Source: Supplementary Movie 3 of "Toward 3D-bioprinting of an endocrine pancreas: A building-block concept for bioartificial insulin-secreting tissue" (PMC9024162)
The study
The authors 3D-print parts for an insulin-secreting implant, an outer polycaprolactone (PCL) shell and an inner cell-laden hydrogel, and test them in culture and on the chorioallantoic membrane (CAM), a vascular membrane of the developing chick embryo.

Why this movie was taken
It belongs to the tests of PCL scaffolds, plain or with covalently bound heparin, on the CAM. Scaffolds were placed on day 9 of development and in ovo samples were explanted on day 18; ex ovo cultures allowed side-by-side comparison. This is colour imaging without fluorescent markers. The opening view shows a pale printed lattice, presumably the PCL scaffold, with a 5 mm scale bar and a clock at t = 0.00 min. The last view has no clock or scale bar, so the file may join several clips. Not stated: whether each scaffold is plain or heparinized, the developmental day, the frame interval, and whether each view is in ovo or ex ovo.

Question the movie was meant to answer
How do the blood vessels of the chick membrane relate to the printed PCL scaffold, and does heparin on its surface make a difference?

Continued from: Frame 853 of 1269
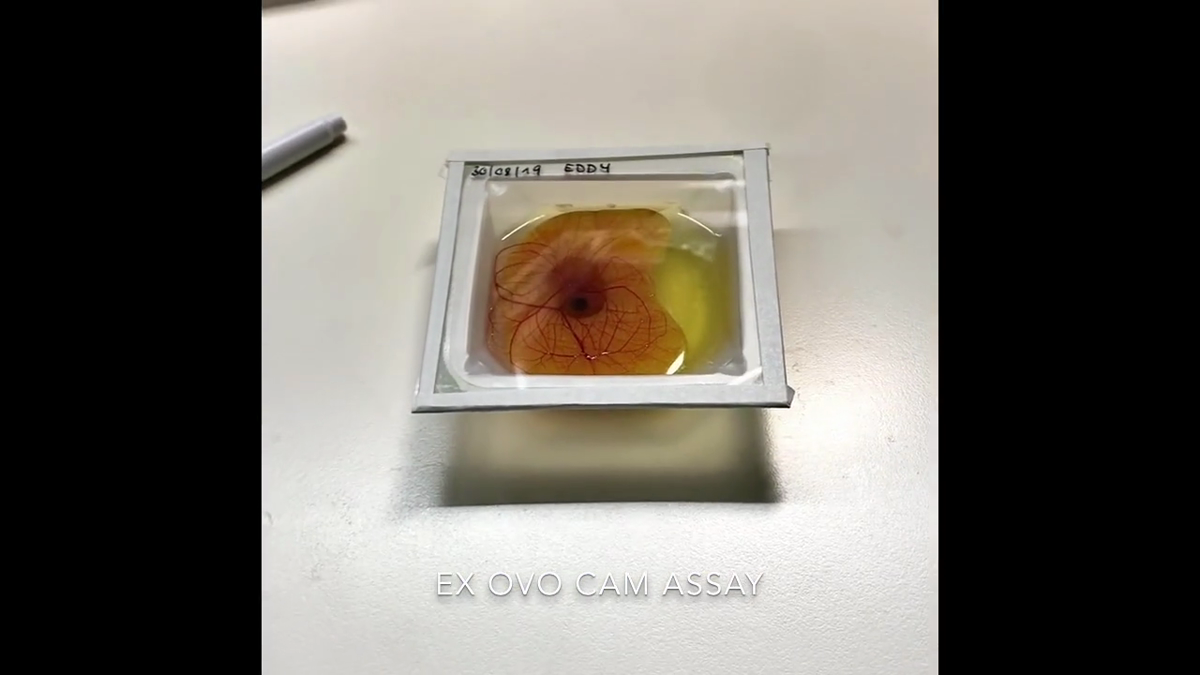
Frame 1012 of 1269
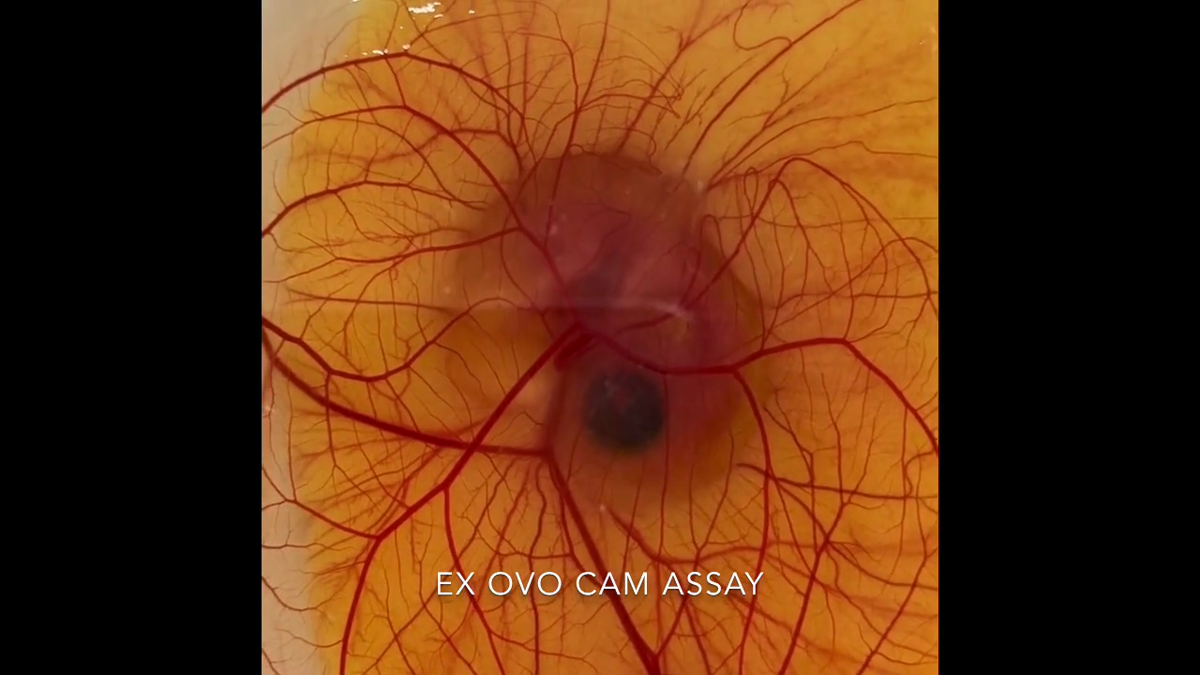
The cultured embryo keeps its blood-filled network, and the closer view reveals its organization rather than new growth. Beside the large fork, a brighter trunk crosses a darker one without an obvious junction, and sharp branches overlie blurred reddish streaks. This strengthens the two-layer reading: allantoic vessels probably lie above yolk-sac vessels, although the crossing alone cannot assign each trunk.

Several trunks converge beside the embryo, where vessels probably pass between its body and the surrounding membranes. Some look brighter than others. In the allantoic circulation, veins return oxygenated blood and arteries carry darker blood outward, but depth could also produce this difference, and flow direction is not visible.

The reddish body and eye shift slightly beneath the trunks, fitting the earlier rocking. Fine branches reaching past the yolk's edge are consistent with allantoic membrane spreading there. No scaffold is visible, so neither vascular attraction nor a heparin effect can be judged.

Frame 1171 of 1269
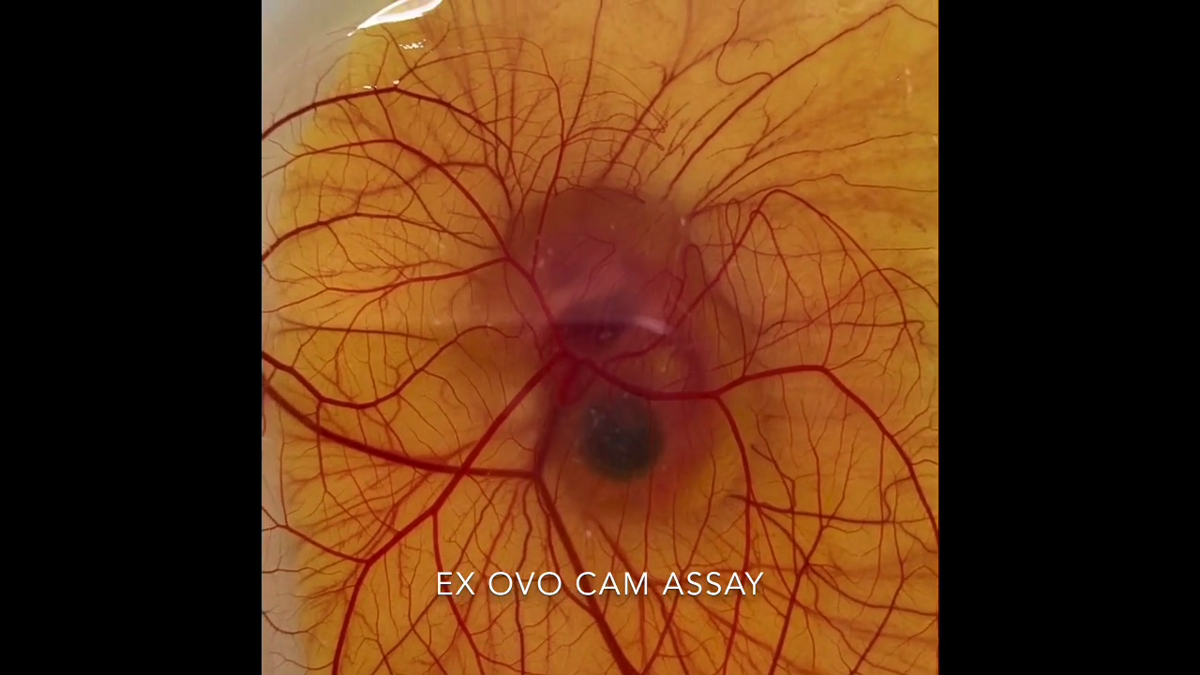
The embryo keeps rocking inside its sac, and the motion now looks repeated rather than a single drift. The translucent outline around the body, probably the amnion, broadens, narrows and broadens again. The eye swings toward the large vessel fork, then back to about its earlier distance. Return movements fit the amniotic contractions and embryonic motility suggested before, but without a clock their rhythm cannot be measured or the two causes separated.

The short, thick vessel segment beside the convergence above the eye swings between oblique and steeper positions as the body moves, while the overlying branches keep their arrangement. This supports the idea that vessels there link embryo and membranes: probably a flexible umbilical or vitelline connection that moves without visibly disturbing the outer bed. A dark red area beside it becomes more distinct at the end, perhaps an organ or limb turning into view.

No branch visibly grows, and no scaffold is present to test heparin.

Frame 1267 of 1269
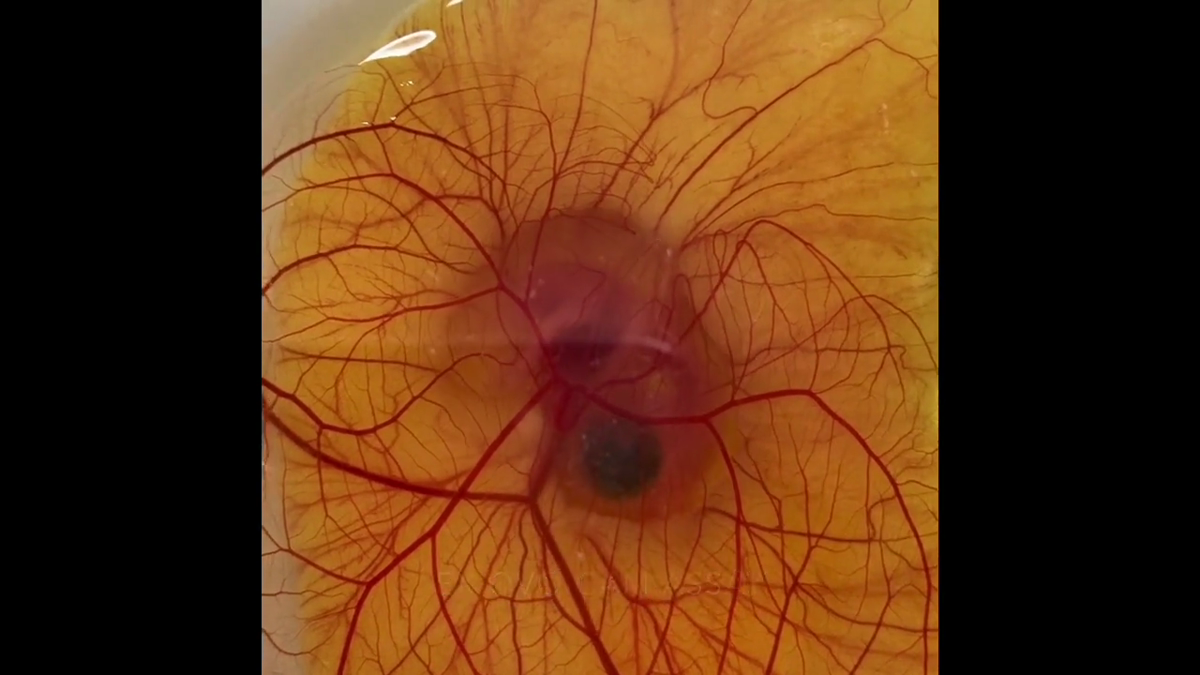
The embryo completes another rocking cycle and ends close to its starting posture. The eye first rises toward the trunk arching over it, swings toward the large fork, then returns. As it rises, a translucent bulge opens on the opposite flank and later subsides, probably as amniotic fluid shifts around the turning body. A second loop strengthens the reading of recurrent amniotic contraction or embryonic motility over passive drift, although dish movement cannot be wholly excluded.

The short, thick vessel tilts to oblique and steepens again in step with the body, supporting a flexible umbilical or vitelline link. The dark red area beside the convergence fades mid-cycle and returns, so it is probably an embryonic part rotating into view rather than a bleed.

The overlying network stays filled and keeps its branching, with no visible growth. This clip therefore ends as evidence of a moving, probably perfused host. With no scaffold here and no identified plain-versus-heparin comparison in the frames, vessel ingrowth and any heparin benefit remain undemonstrated.

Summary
The chick embryo's heart fills the chorioallantoic membrane, a gas-exchange organ in which growth factors and flow shape the vessel tree. The scaffold meets a mature network: at t = 0 a blood-filled trunk nearly 1 mm wide already curves inside its rim. By 1.85 days pale, wrinkled tissue bridges the implant's open side and hides that trunk; by about 2.3 days it nearly closes the central gap. Outside the rim a finely wrinkled sheet is continuous by about 4.5 days and coarsely folded by about 5.5, while the trunk and fork stay filled, masked at times only by glare. The implant slides more than 6 mm toward its open side in 5.1 days, carrying nearby vessels part of the way, while dark bodies moving beneath suggest a living embryo. Fine branched red vessels cling to the lower outer rim, distinct by about 3.2 days; a hairpin vessel shows beside them after 4.1, and a continuous dark red band by about 5.5. A different embryo, cultured ex ovo, then rocks beneath a filled, branching network that shows no visible growth. That clip has no clock.

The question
This movie answers the vessel question partly and the heparin question not at all. Host vessels lie beside and probably beneath the scaffold, and filled branches reach its outer rim (frames 1, 121, 151 and 229). The trunk and looping vessel there are present within the first hours and the fork by about 0.8 days, so their apparent convergence is not angiogenesis. Fine vessels do become attached to the outer wall (frames 229 to 466), the closest host-scaffold contact seen, but they could be new, remodelled or dragged there. No vessel clearly enters the pores, although pale material and overlying tissue could hide fine ones. One scaffold of unstated coating is followed, and the ex ovo views (frames 484–1267) show none, so plain and heparinized PCL cannot be compared.

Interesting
First, fine vessels and then a dark red band ride with the scaffold's outer wall while the pores stay bloodless. Host tissue may adhere to and vascularize the surface first. Attachment is fairly certain; growth is a guess. Perfused fluorescent lectin, sections through the rim and labelling of dividing endothelial cells, on plain and heparinized PCL, would test it.

Second, the rim retreats faster than the looping vessel between about 2.3 and 4 days, and the fine branches between them run straight and parallel. Traction may align existing vessels toward the implant, mimicking angiogenesis; in other eggs, embryo movement ranges from gentle gliding to kicks strong enough to disturb a scaffold on the membrane [PMC4616043]. Coupling is fairly certain, its cause less so. Tracking surface beads with and without a sedated embryo could separate tissue contraction from embryo movement.

Third, the surface reaction combines a lasting wrinkled sheet with reflections that vanish within hours. Chorionic epithelium can thicken and keratinize beneath tumour implants [PMC4619851], but drying may act here too, and the shell opening's edge shifts abruptly near 3.7 days. Cornification or drying is likely, their shares unknown. Humidity-controlled, scaffold-free controls and sections stained for keratin and fibrin would separate them.

